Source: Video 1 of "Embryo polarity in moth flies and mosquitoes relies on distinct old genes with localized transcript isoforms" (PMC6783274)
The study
The authors ask how head-to-tail polarity is set up in embryos of different flies, including moth flies, mosquitoes and crane flies. They compare maternal transcripts between egg halves and test candidate genes by RNA interference and by mRNA injection.

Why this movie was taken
It accompanies an experiment in the moth fly Clogmia albipunctata in which mRNA of the maternal transcript isoform of odd-paired (Cal-opa Mat) was injected into the posterior pole of 1 hr-old embryos. One live embryo is shown in a single panel, in ventrolateral view. The caption does not restate the treatment; it is taken from the text that cites the video. No fluorescent marker is described, and the colours appear to be those of the embryo itself in ordinary light. The age at filming, frame interval, playback speed and scale are not given, and no clock or scale bar is visible in the frames supplied. The caption does not say which end is anterior.

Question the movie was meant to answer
What does the living embryo look like along its length after this injection, and does anything in it move?

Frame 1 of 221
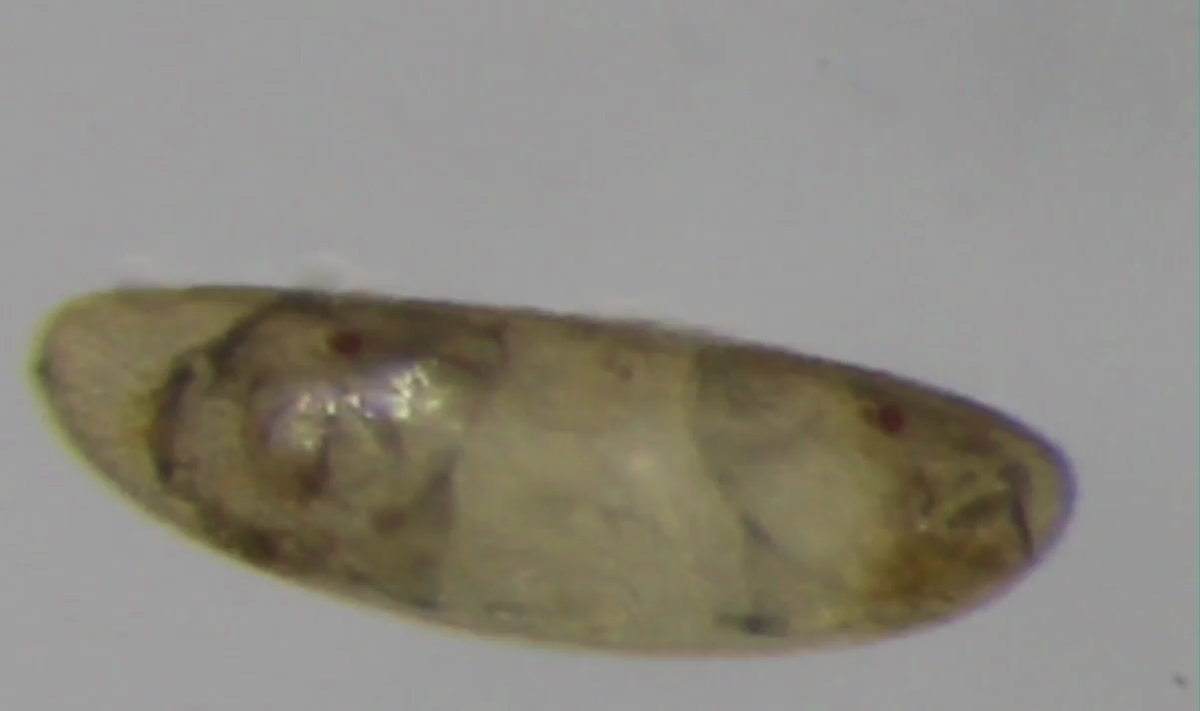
This late-stage moth fly embryo is building a head at both ends: each half carries a compact, pigmented eyespot and, nearer the pole, dark folded structures that are probably hardened head capsule and mouthparts. Normally a fly embryo has one head, with the eyes and feeding apparatus at the anterior and abdominal and tail structures at the posterior.

That polarity begins with maternal mRNA placed in the egg before zygotic genes take over. Odd-paired encodes a zinc-finger transcription factor, best known in Drosophila for its zygotic role in segmentation. Supplying its maternal isoform at the posterior pole tests whether it is enough to impose anterior fate there, by switching on head genes and suppressing tail fate. Two eyespots so far apart are hard to explain as one larval pair, so a mirror-image duplication is the likely reading.

Patterning is long finished: pigment and dark cuticle indicate differentiated larval tissue. The pale middle probably contains remaining yolk or gut, and I see no clear tail. The two ends are not identical, one being set back from the eggshell pole, but which is the original anterior cannot be told. A single frame cannot show whether muscles and nerves work; movement would.

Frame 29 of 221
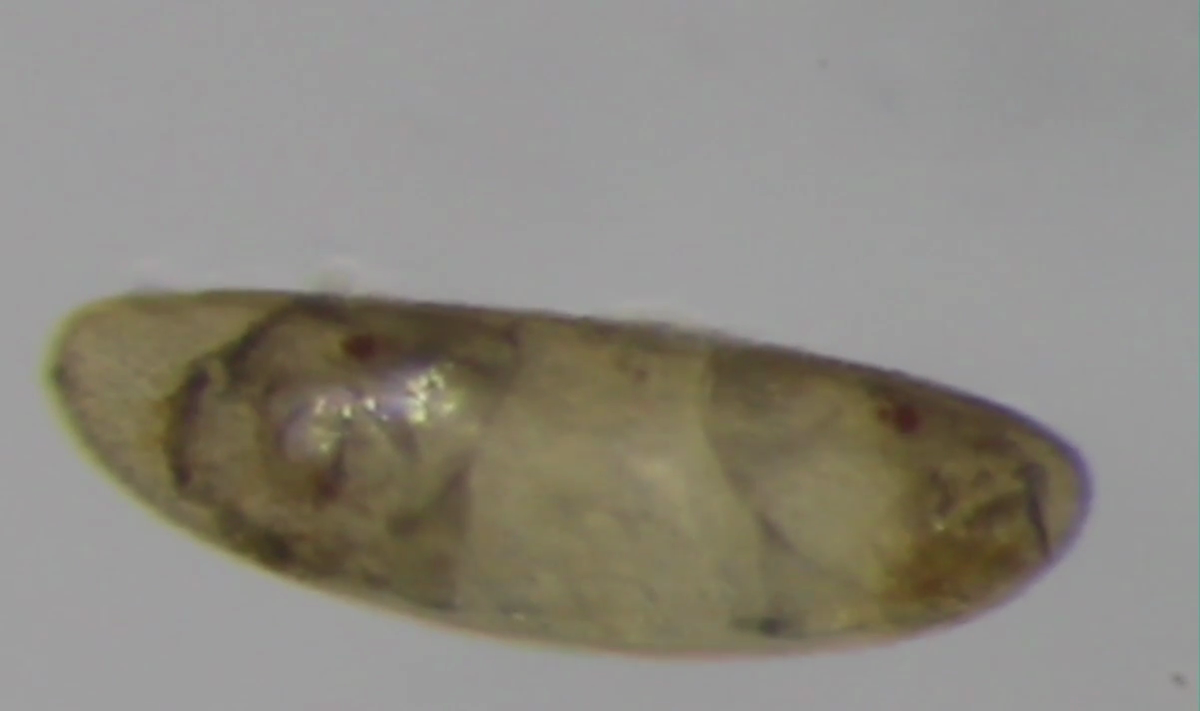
The head nearest its pole is already active. A patch of amber, granular tissue beside its mouthpart-like folds, on the side away from the eyespot, pulls away from the pole and inward within about the first ten frames, by almost 1% of egg length, then slips back by the end of the interval. The eyespot, terminal fold and eggshell around it stay in register, so the egg's slow drift and turn do not explain it. This is probably muscle working the pharynx or mouthparts inside a still head capsule, though pressure passed on from muscle elsewhere could also push the tissue.

In unmanipulated moth flies, muscle contractions begin only about 7 h before hatching (PMC3883683). If this is muscle and development is on schedule, the larva is close to hatching.

The half set back from its pole makes no clear movement yet. It has a second, fainter reddish-brown patch deeper in the tissue, opposite its eyespot. It could be the partner eye seen through the head, which would favour a separate eye pair there, but pigmented mouthparts could look the same.

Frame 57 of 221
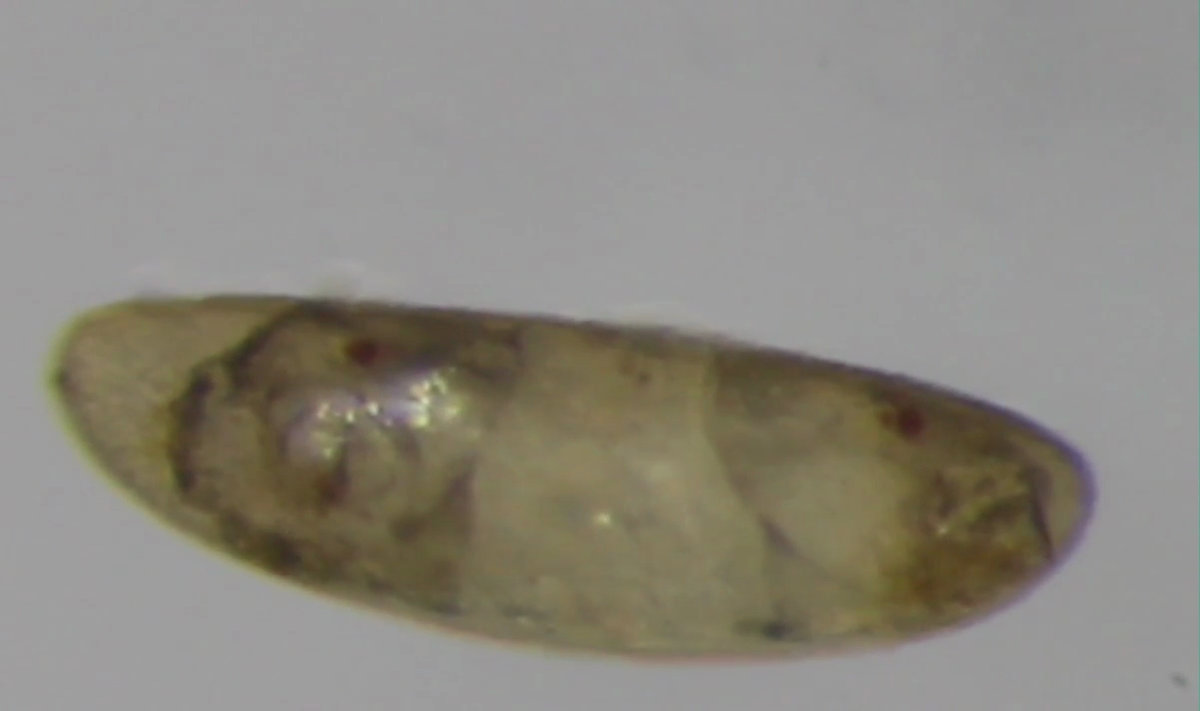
Both heads now move. In the one nearest its pole, the amber tissue rests until about frame 38, pulls inward again over some five frames, partly lets go, and pulls a second time less strongly. Return to the same resting place and a repeat stroke favour muscle over settling or a rolling egg.

In the head set back from its pole, a dark knob on the outer edge, along the flank opposite the eyespot, shifts inward and away from its pole at about frame 49. It moves by roughly 0.4% of egg length, holds for some six frames and has nearly returned by the end. The eyespot and the deeper reddish-brown patch stay in place, so this is local, probably a mouthpart or the wall beside it being drawn in. Each head's tissue is drawn away from its own pole, as expected if similar muscles formed in mirror image, but the strokes start at different times, so the heads are not moving as one.

The bright point in the pale middle flickers and then brightens while the borders of that region keep their shape. A reflection explains it without gut contraction.

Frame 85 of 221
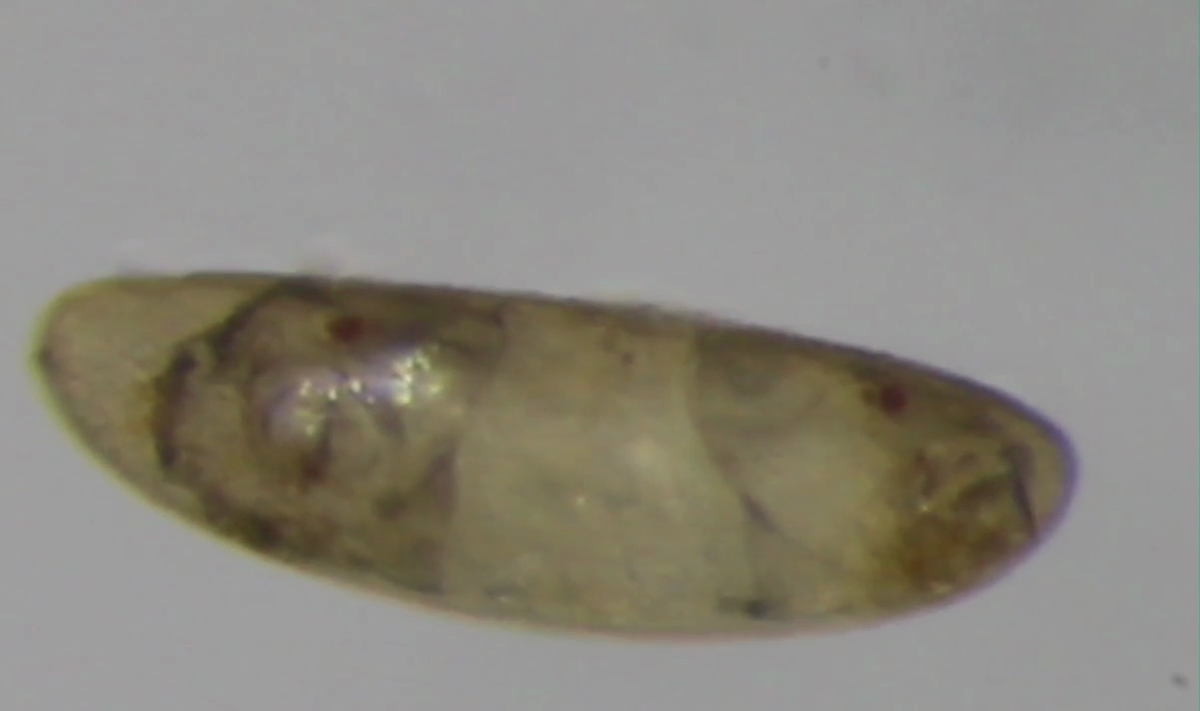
The head nearest its pole repeats its stroke. The amber tissue relaxes to its resting place by about frame 63, pulls inward from about frame 65 to 72, and eases back by frame 82. The pull is quicker than the return, which fits active contraction followed by slower relaxation, and the eyespot and terminal fold do not follow it. Repeated working of the pharynx or mouthpart muscles before hatching is the likeliest cause, though the tissue itself cannot be identified from outside.

The opposite head is quiet after its single stroke. The knob on its edge stays at rest, and the dark bars beside the reddish-brown patch keep their length and contrast. The two heads therefore do not share this stroke.

The bright point in the pale middle goes out within about three frames near frame 68 and reappears briefly and faintly near the end. The borders of that region shift by only about 0.1–0.2% of egg length, far less than the amber tissue, so no contraction wave crosses the gut or body wall.

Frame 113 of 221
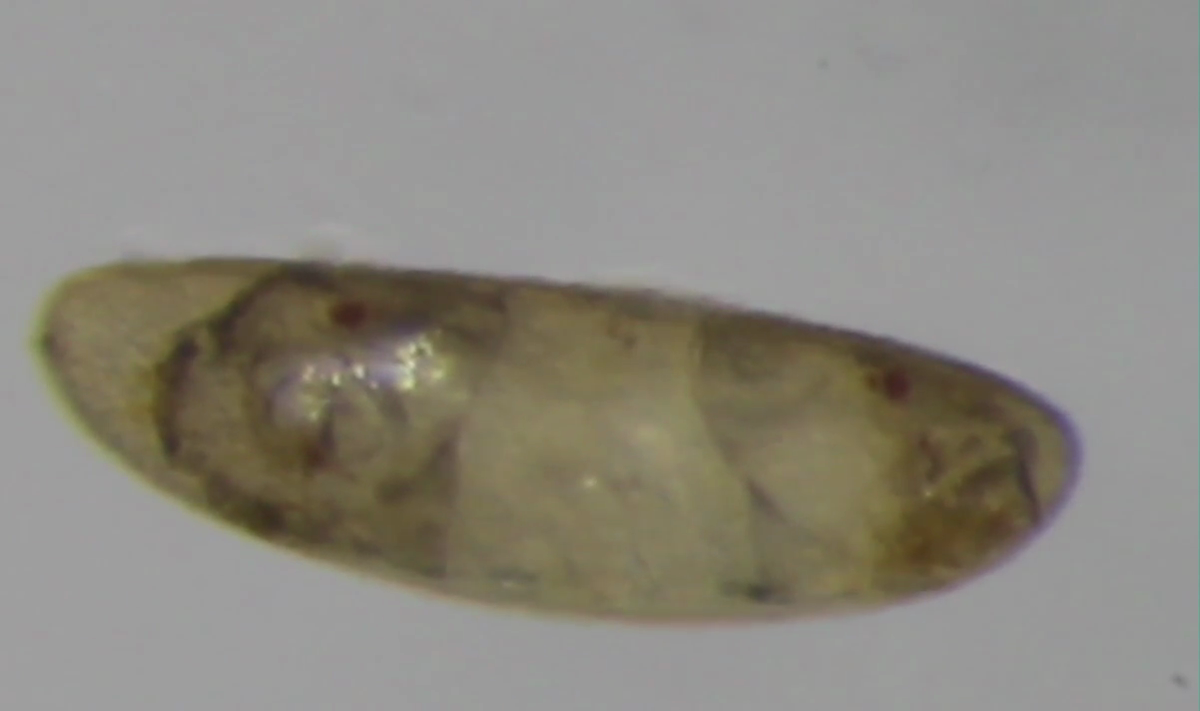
The active head makes two further strokes of unequal size. Its amber tissue pulls inward sharply at about frame 90, lets go by frame 101, makes a much smaller pull at about frame 105, and has settled again by frame 113. Stroke size and spacing vary, so this resembles irregular late-embryonic muscle activity more than a steady beat such as a heart's. In fruit fly embryos such activity is first driven by the muscles themselves and later patterned by nerves (PMC11175612); nothing here tells which applies.

The opposite head stays quiet: its edge knob, dark bars and reddish-brown patch hold their positions while its neighbour works. That is not paralysis, since it has moved once already, and a long rest between movements would look like this.

The bright point in the pale middle vanishes and returns late in the interval close to its former place. It does not keep time with the strokes, and a reflection from a nearly still surface is enough to explain it.

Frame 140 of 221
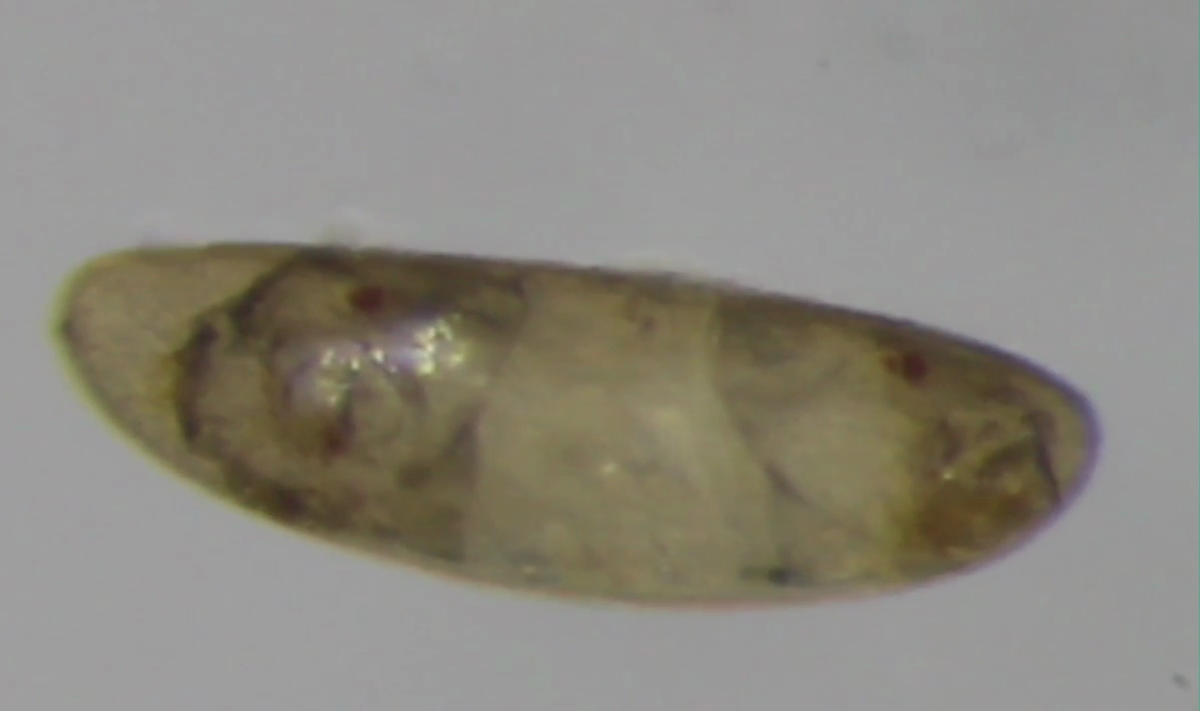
The head nearest its pole makes one of its strongest strokes. After a rest, the amber tissue is pulled away from the pole and inward from about frame 126 to 132, by about 1% of egg length, and is nearly back in place by frame 140. The pale ridge and dark bar in front of it change appearance at the same moment, so the pull also disturbs the mouthpart region, while the eyespot and terminal fold stay fixed to the shell. A whole-head jerk or a roll of the egg would have carried all of them together. Muscle inside a rigid head capsule, drawing on pharynx or mouthparts, is the best explanation.

The other head remains at rest through this stroke, with its edge knob and reddish-brown patch in place. Even a strong movement at one end is not passed to the other, which argues that pressure transmitted along the egg is not moving both heads.

The pale middle keeps its borders, and only its bright point dims and returns, as a reflection would.

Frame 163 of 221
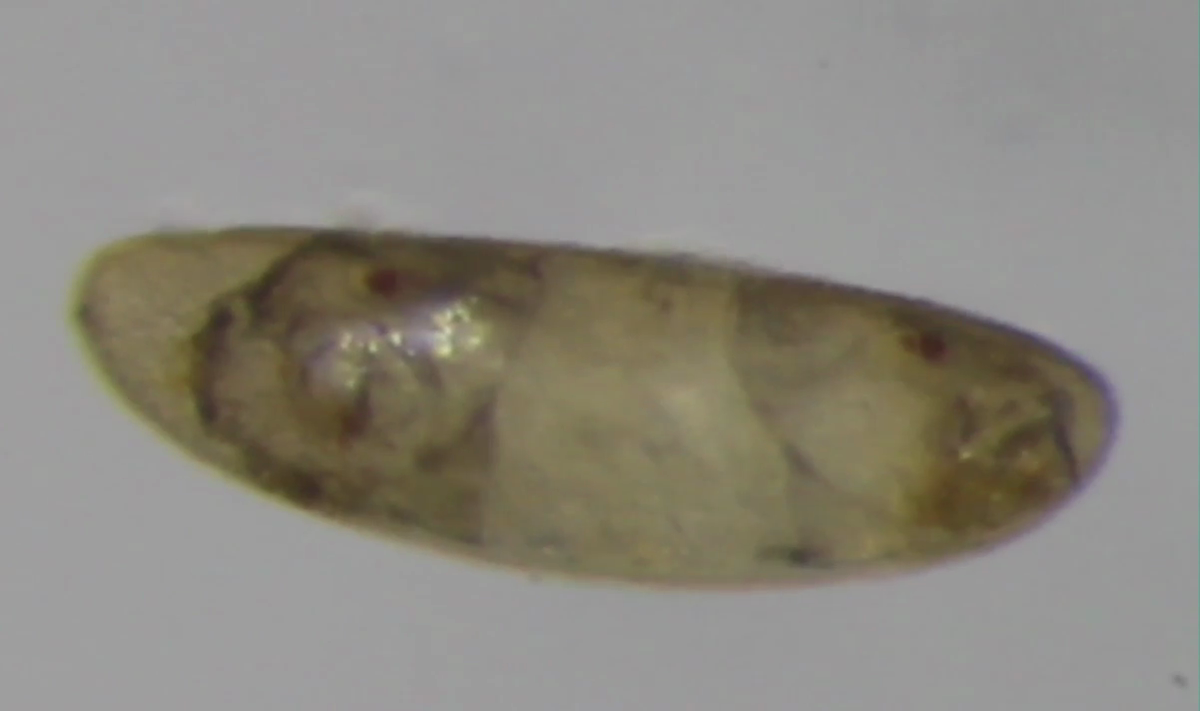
The active head alternates rest with movement. The amber tissue completes its return early in the interval and rests until about frame 152. It then makes a small pull, and by the last frames it is being drawn inward again in the start of a larger stroke. Nothing similar happens in the opposite head, whose edge knob, dark bars and reddish-brown patch hold their places. The image softens briefly near the end, which could alter the apparent darkness of fine bars but not shift one tissue against its neighbours.

The borders of the pale middle keep their shape, so neither a gut contraction wave nor body-wall shortening accompanies the movement. The activity is confined to head tissue.

The two eyespots remain along the same flank of the egg, and the moving tissue of each head lies along the other flank. The duplicated halves therefore probably share one back-to-belly axis, as expected if the injected transcript reversed head-to-tail identity and left dorsoventral patterning intact.

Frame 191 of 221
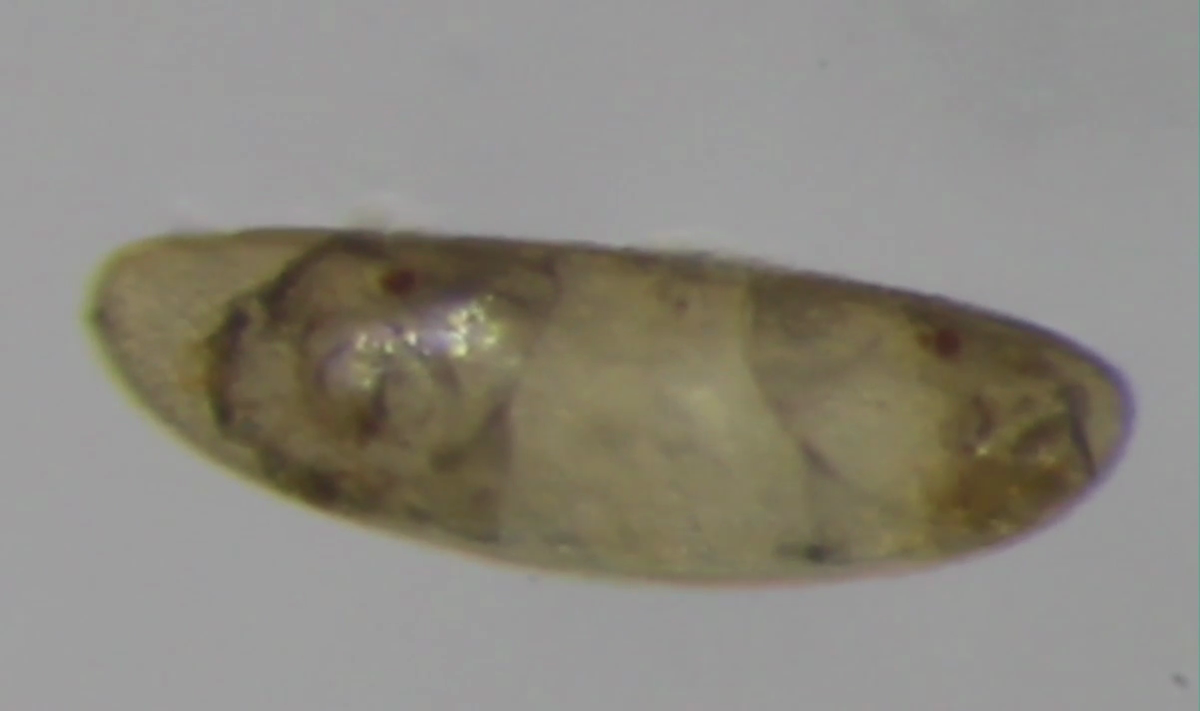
The head nearest its pole strokes twice. Its amber tissue reaches full pull at about frame 166, springs back by frame 175, and is pulled in again to about frame 187 before it begins to let go. The pale ridge and dark bar in front of it sharpen with each pull and fade between them, so what looks like a mouthpart tilting is a repeated movement linked to the deeper tissue. A change of focus would have affected both heads, and the eyespot and terminal fold hold still throughout.

The knob at the edge of the other head makes a slight inward shift at about frames 165–168, less than half the size of its earlier stroke and close to the limit of detection. It falls during the first pull of the active head, but nothing follows the second pull, so one coincidence does not show that the heads are coupled.

The edges of the pale middle travel with the eggshell without narrowing. Muscle activity is therefore evident at one end and only hinted at in the other over this interval.

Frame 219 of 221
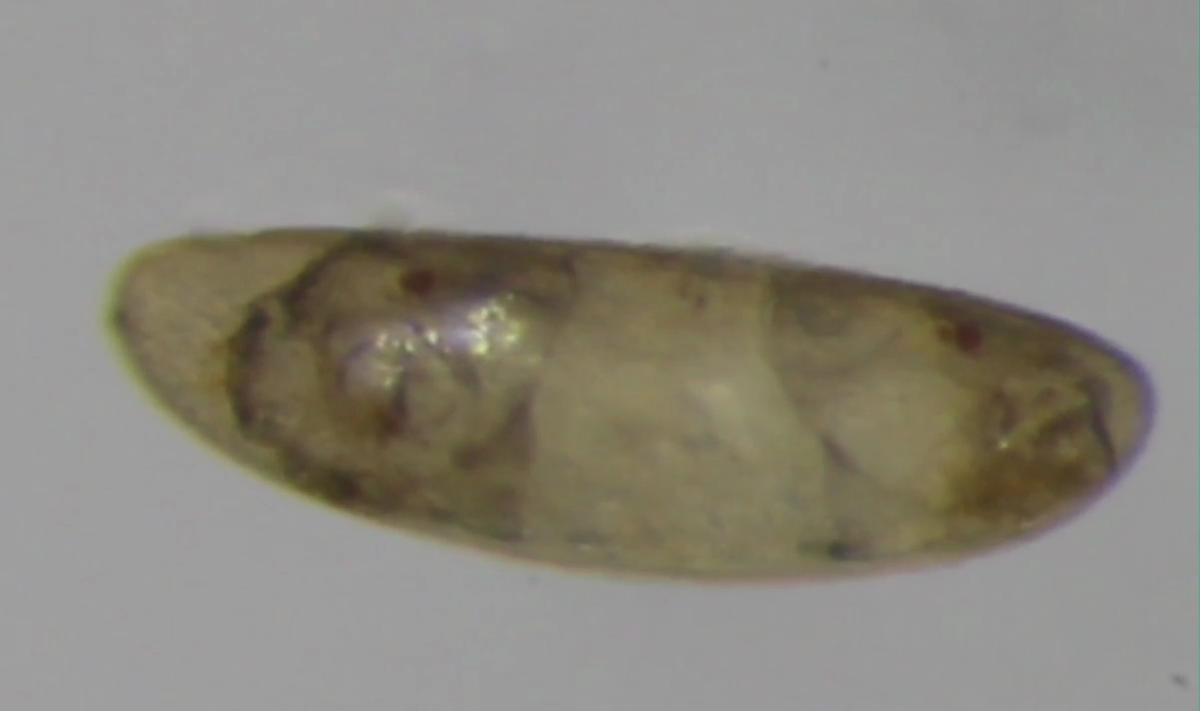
The head set back from its pole moves a second time. The dark knob on its edge is drawn inward and away from its pole at about frame 199, holds for about seven frames and drops back by frame 207, repeating the size, direction and duration of its stroke near frame 50. A reproducible there-and-back movement inside a still head is strong evidence for muscle, probably acting on a mouthpart or the adjoining head wall.

The other head is near rest at that moment. Its amber tissue has relaxed, and the part beside the shell lies in a changed position with a bright highlight for some twenty frames. It then twitches at about frame 210 and pulls inward again by frame 218, when the highlight disappears. The heads therefore contract at different times, as expected if each has its own muscles, and perhaps its own nervous control, though nothing here reports nerve activity.

Both eyespots, the terminal fold and the edges of the pale middle still drift with the eggshell, so the trunk between the two heads shows no contraction wave.

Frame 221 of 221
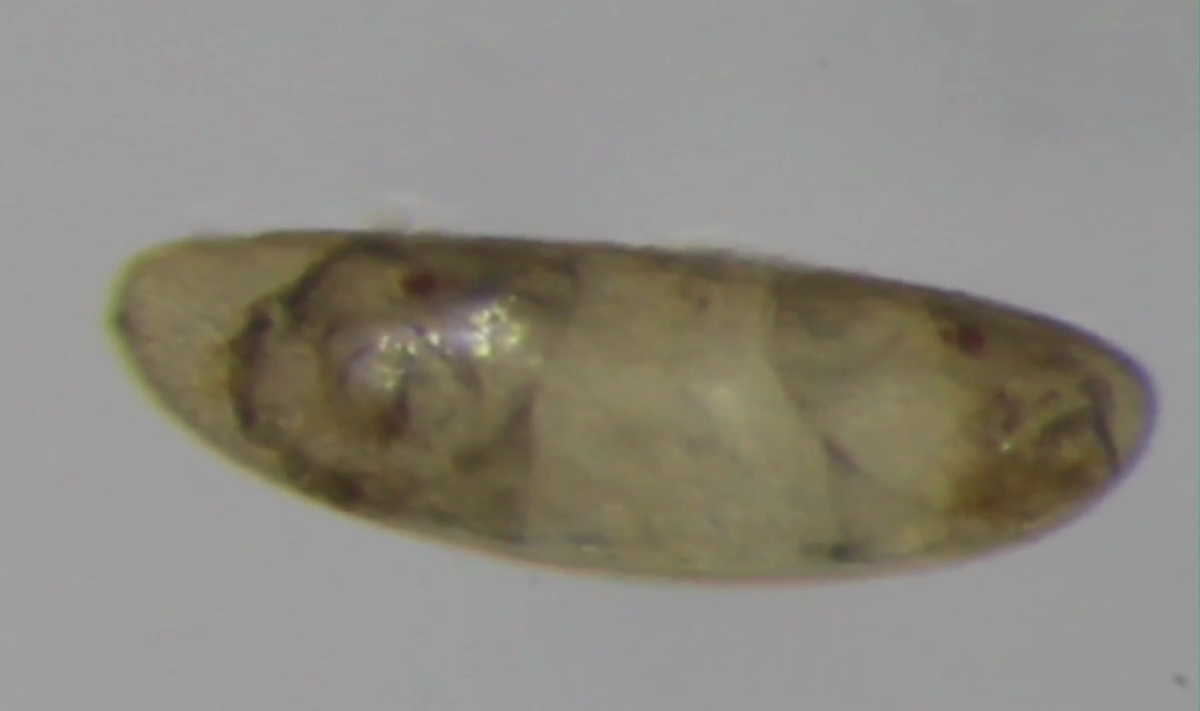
The embryo makes no new movement over these last frames, which are too few to contain a full stroke. In the head nearest its pole the amber tissue is still held inward from the pull that preceded them, and in the other head the edge knob is at rest.

The movie therefore supports more than an anatomical conclusion. Eye pigment and head-like cuticle have differentiated at both ends, and tissue inside each head makes local there-and-back movements that its eyespot and the shell do not share. That is best explained by working muscle at both ends, so whichever head is the induced one, its differentiation probably went as far as contractile tissue. Whether nerves drive the strokes is not shown, since late-embryonic muscle can twitch without them. This fits anterior fate imposed by maternal odd-paired supplied at the posterior, but one embryo without an uninjected control beside it cannot prove that cause.

